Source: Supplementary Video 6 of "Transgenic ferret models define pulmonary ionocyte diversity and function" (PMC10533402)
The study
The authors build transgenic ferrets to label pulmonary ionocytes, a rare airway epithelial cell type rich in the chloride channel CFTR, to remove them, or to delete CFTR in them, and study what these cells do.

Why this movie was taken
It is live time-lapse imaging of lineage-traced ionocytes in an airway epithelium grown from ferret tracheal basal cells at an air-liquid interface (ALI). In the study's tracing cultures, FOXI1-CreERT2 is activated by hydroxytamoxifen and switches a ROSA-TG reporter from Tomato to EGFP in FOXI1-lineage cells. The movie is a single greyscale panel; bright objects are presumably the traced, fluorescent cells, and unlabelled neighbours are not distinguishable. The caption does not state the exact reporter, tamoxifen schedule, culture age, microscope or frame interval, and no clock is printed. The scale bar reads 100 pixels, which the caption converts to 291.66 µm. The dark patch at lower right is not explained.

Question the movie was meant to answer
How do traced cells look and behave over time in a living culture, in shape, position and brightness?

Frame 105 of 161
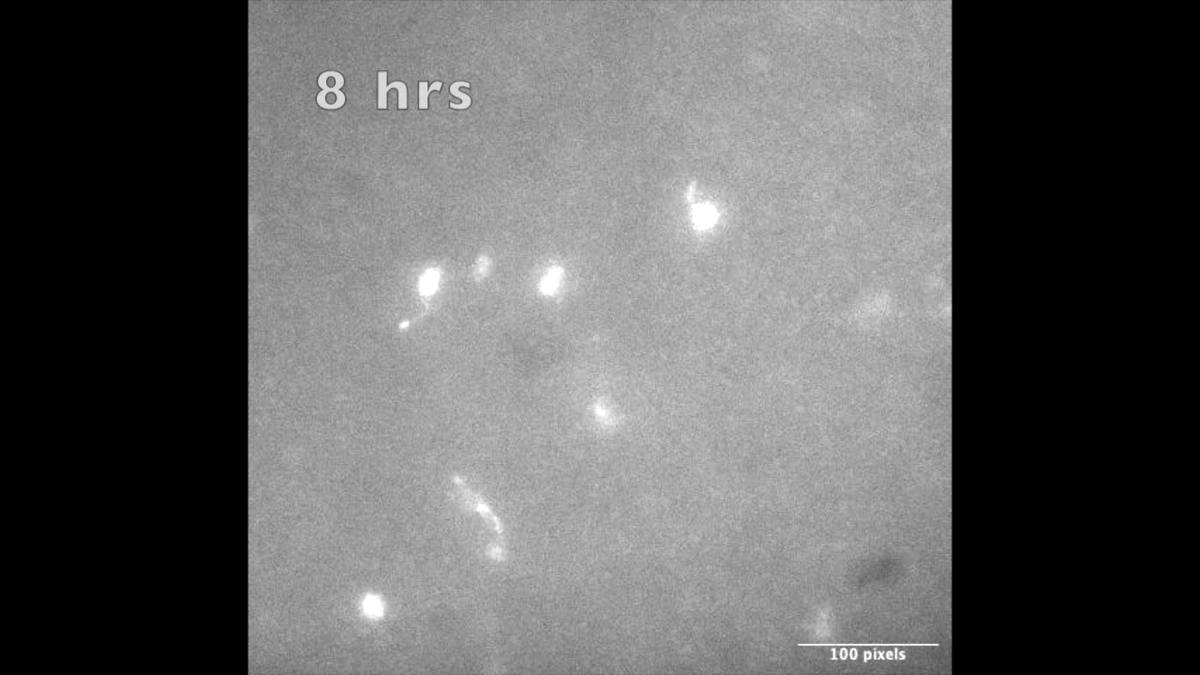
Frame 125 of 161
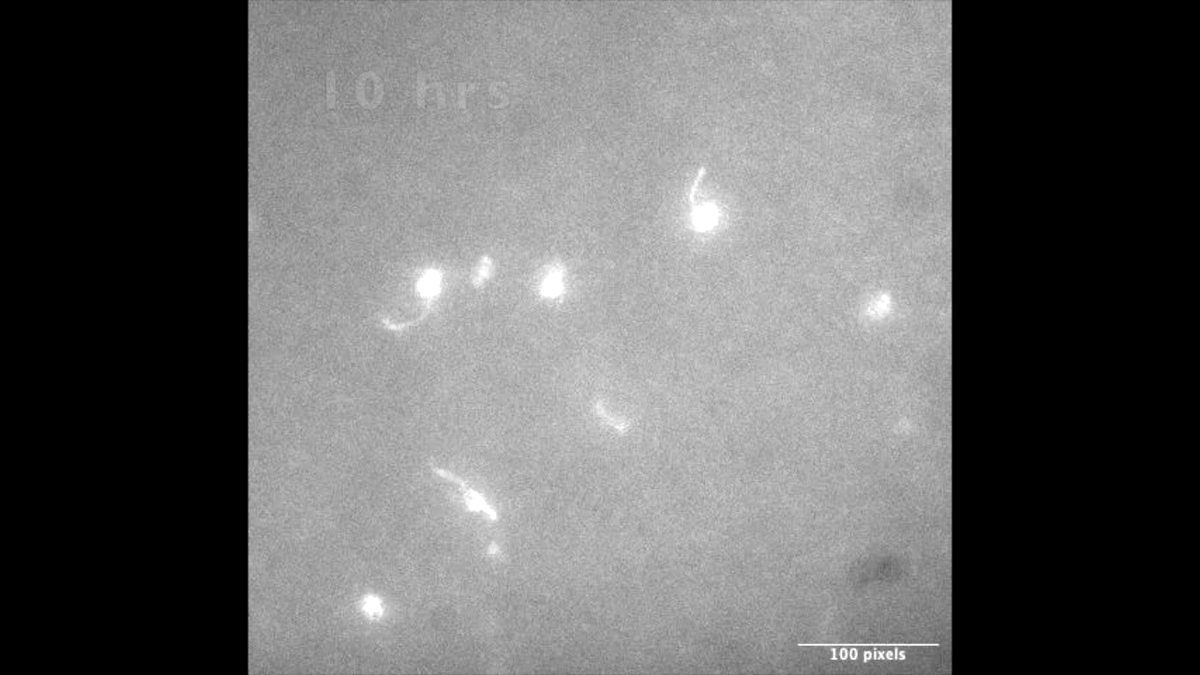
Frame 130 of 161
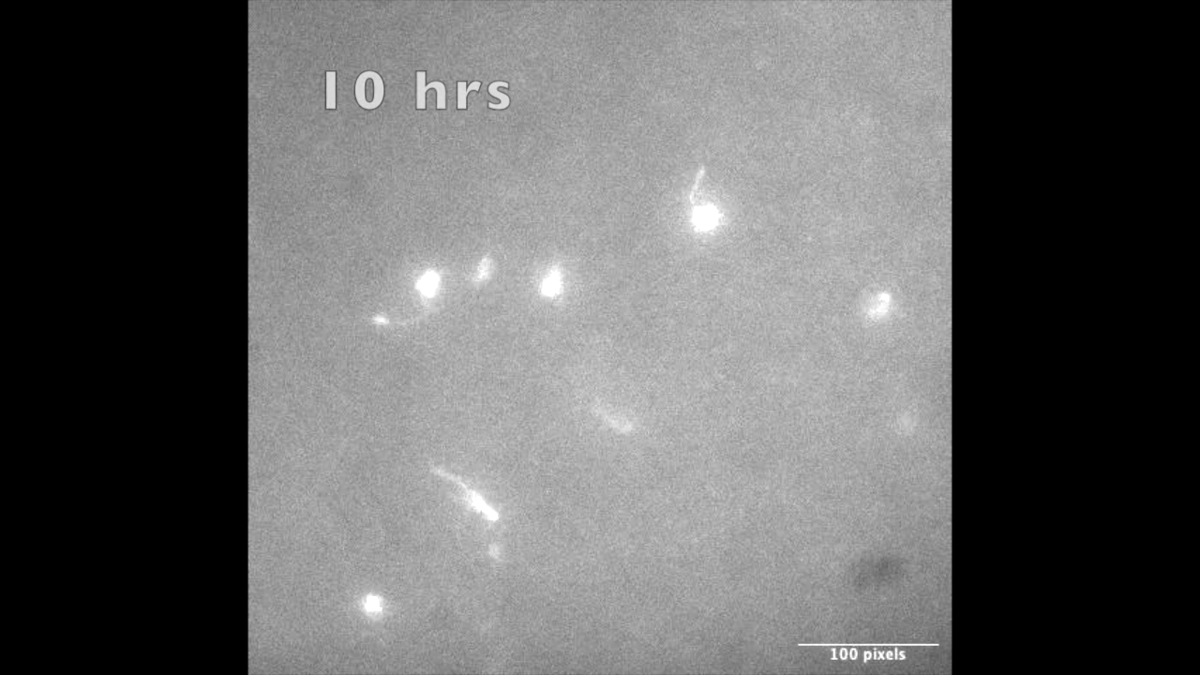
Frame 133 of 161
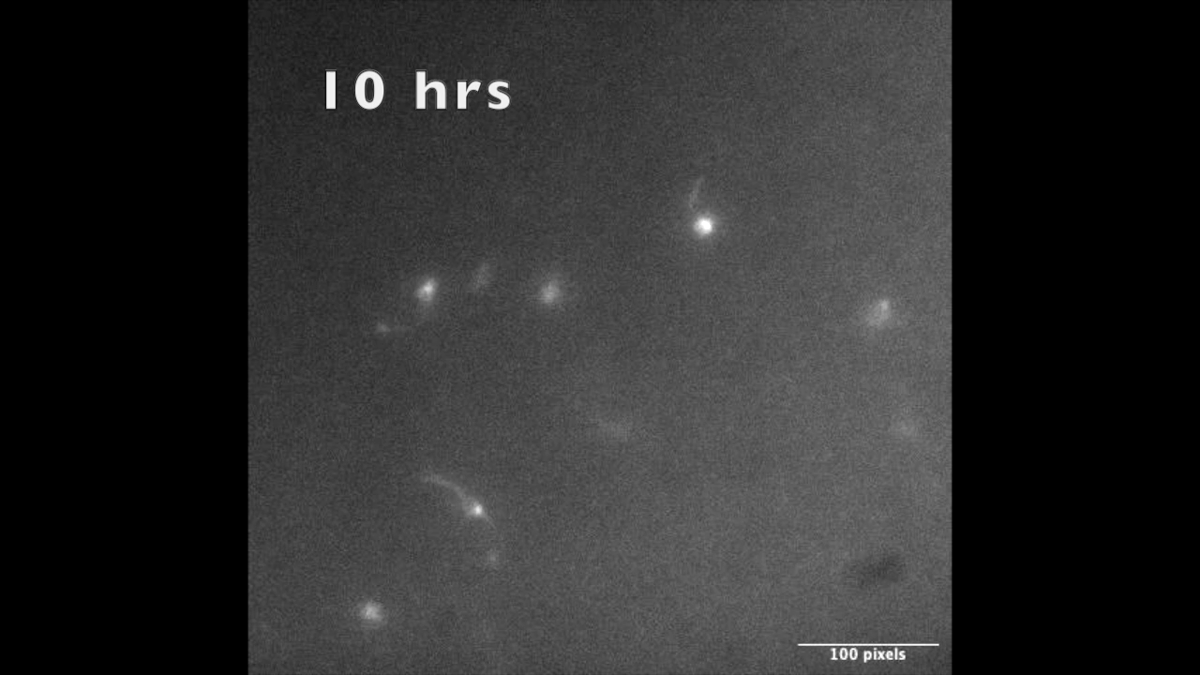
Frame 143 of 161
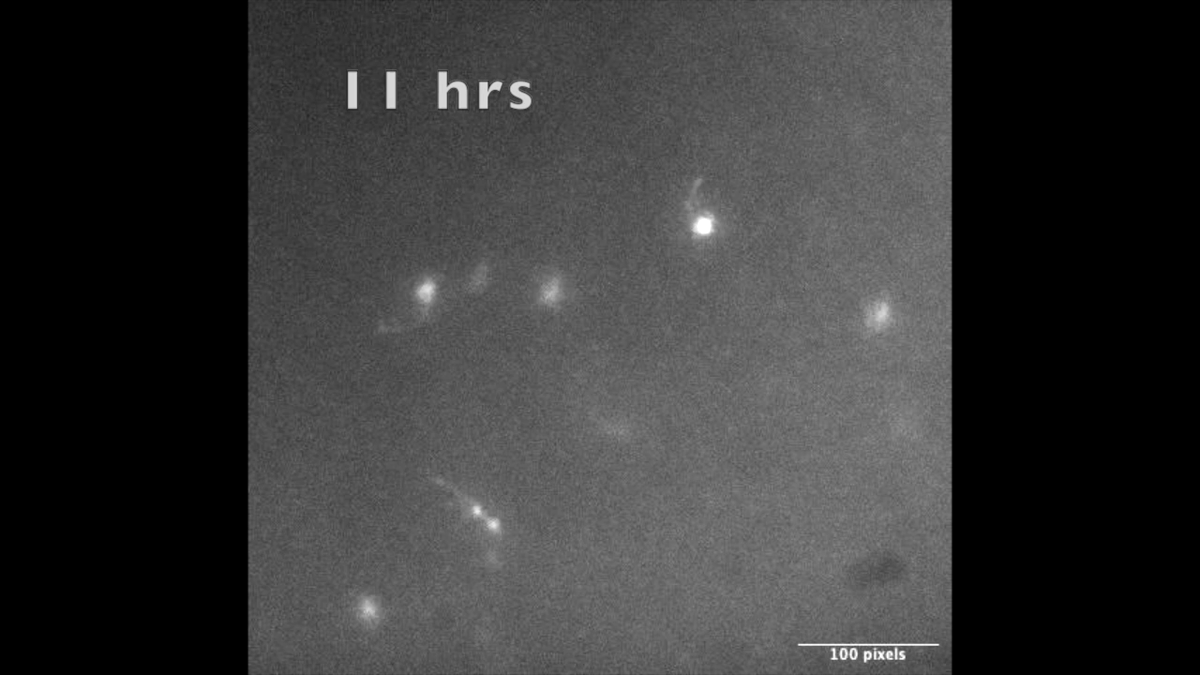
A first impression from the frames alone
One end grows, retracts, regrows and fades, then the other end puts out a process. Frames: the upper process is long by frames 110-115, shorter at 119, long again by 124-133, then shorter and diffuse by 145-151. Signal moves into the lower end as two swellings (138-148), and a thin outgrowth with a small spot appears at that end by frames 156-161. Inference: the cell may alternate its active end along a fixed axis, with a limited pool of cytoplasm shared between ends. Ionocyte appendages are known from fixed and whole-mount work; bipolar switching in a living ionocyte is not explained by the background. Two overlapping cells or tilt remain possible.

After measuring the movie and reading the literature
Traced airway cell shifts signal between its ends
In a living ferret airway culture, one labelled cell-like object of the ionocyte lineage lengthened at one end while the other end shortened, twice; its fluorescence then moved to the lower end, and a short process appeared there once.

First, the limits. This is one object in one movie: 1 of 1 for two active ends, 0 of 2 for the other process-bearing cells measured. Whether it is one cell, whether it is an ionocyte, and whether it tilts cannot be tested without nuclear, membrane or cell-type markers and z-stacks. The idea of a limited pool shared throughout failed its test: total fluorescence relative to neighbours rises two- to four-fold between frames 96-100 and 133-135, whichever reference or strip width is used.

The described sequence is in the pixels. After removing repeated frames and stage jitter, the upper process reaches about 60 px from a fixed point at frames 110-115, 36 at 118, about 60 again at 125-135, 51 at 143, and is gone by 148. The lower end is withdrawn when the upper is longest and thickened when it is short. Two swellings are clear at f138-151, and a short process with a terminal spot leaves the lower end from about f155. The first reader did not include an earlier lower extension at f95-103.

Upper and lower extents are inversely related (rho -0.84; -0.50 from the moving body; 0 of 35 time shifts as low). Total span changes, so it is not rigid sliding. The relation weakens to -0.29 with a peak-linked threshold.

In unsaturated frames 133-161 the total is steady (CV 5-10%) while the upper part falls 0.33 to 0.04 and the lower rises 0.06 to 0.39. That direction holds in all 12 versions of the measurement; step-by-step coupling is weak (-0.12 to -0.42). A focus change at f145 probably helps the last of the upper process vanish, and one control cell's reach does follow the target (-0.49). But much of the shift came before it, and neighbouring processes do not follow.

I infer, at about 65%, one elongated cell remodelling both ends, with content shifting once from upper to lower. Two overlapping cells remain at about 25%. Repeated switching is not shown: loss of the upper end followed by lower outgrowth happens once. Mechanism is untested.

The paper already states that ionocytes have dynamic appendages and pictures living ionocytes with processes at both ends. Early-labelled cultures also contain traced neuroendocrine and other cells with long processes; the schedule here is not given. Seesaw competition between protrusions and reversal along a line are known in migrating cells. What is left is a timed, two-ended description in one FOXI1-lineage object: real, modest, a new case of a known kind.

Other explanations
1. Two adjoining or overlapping cells (about 25%). For: two swellings; two or more objects here at f1-73; a faint separate spot below; total signal rises 2- to 4-fold from f96-100 to f133, as if material entered the plane or strip. Against: reciprocal redistribution with steady total at f133-161.

2. Focus, tilt or display change as main cause (about 10%; contributor, likely). For: display jumps at f95-96, 104-105, 131-133, 145-148; cell C broadens at f145 (6.1 to 7.1 px) and its reach follows the target (rho -0.49); the early rise in total. Against: about half of the upper loss and most of the lower gain occurred by f141-143, before the f145 focus step; processes A and B do not follow. Local tilt of this cell cannot be excluded.

3. Not an ionocyte (about 40%, compatible with the main reading). With tamoxifen on days 1-17 only about 30-40% of traced cells are ATP6V1G3+, and traced PNECs and non-ionocytes have long thin processes; with days 14-22 nearly all are ionocytes (Extended Data Fig. 10c-g). This movie's schedule is not stated.

4. Division: swellings do not separate; about 3%.

5. Rigid sliding: refuted by changing span and redistribution.

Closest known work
Nearest: PMC10533402 (source, opened): dynamic appendages stated and two-ended shapes pictured. Left as new: timing, inverse length change of two ends and signal shift, in one object.
PMC12757058 (opened): seesaw oscillations of competing protrusions in branched migrating macrophages and endothelial cells. Same kind of behaviour; other cells, with actin activity measured.
PMC7153896 (opened): cancer cells on stripes depolarise at one end and repolarise to the other. Same reversal along a line; whole cell travels, artificial confinement.
PMC1277851 (opened): fixed human PNECs with long processes; no dynamics.
PMC11528218 (opened): zebrafish neuromast ionocyte progenitors invade, mature skin ionocytes are not motile; no two-ended switching in passages read.
PMC11045446 (opened): mentions ionocyte extensions; no dynamics in passages read.
PMC10575720 (opened): transport; nothing on process dynamics in passages read.
The searches returned no report of live two-ended remodelling in an airway ionocyte.

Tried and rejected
Peak-linked thresholds: lose thin dim processes when the body brightens; result reported as unfavourable. Signal fractions (rho -0.92): parts of a whole are bound to anticorrelate, replaced by signal relative to neighbours. Signal levels at f105-130: references saturated, not used. Connected-component reach: merges the lower spot at f93-103, breaks the upper process at f140-143 and the lower spot at f158-161. Fixed-gain views saturated. A limited pool shared throughout: rejected, because total signal rises 2- to 4-fold before f133.

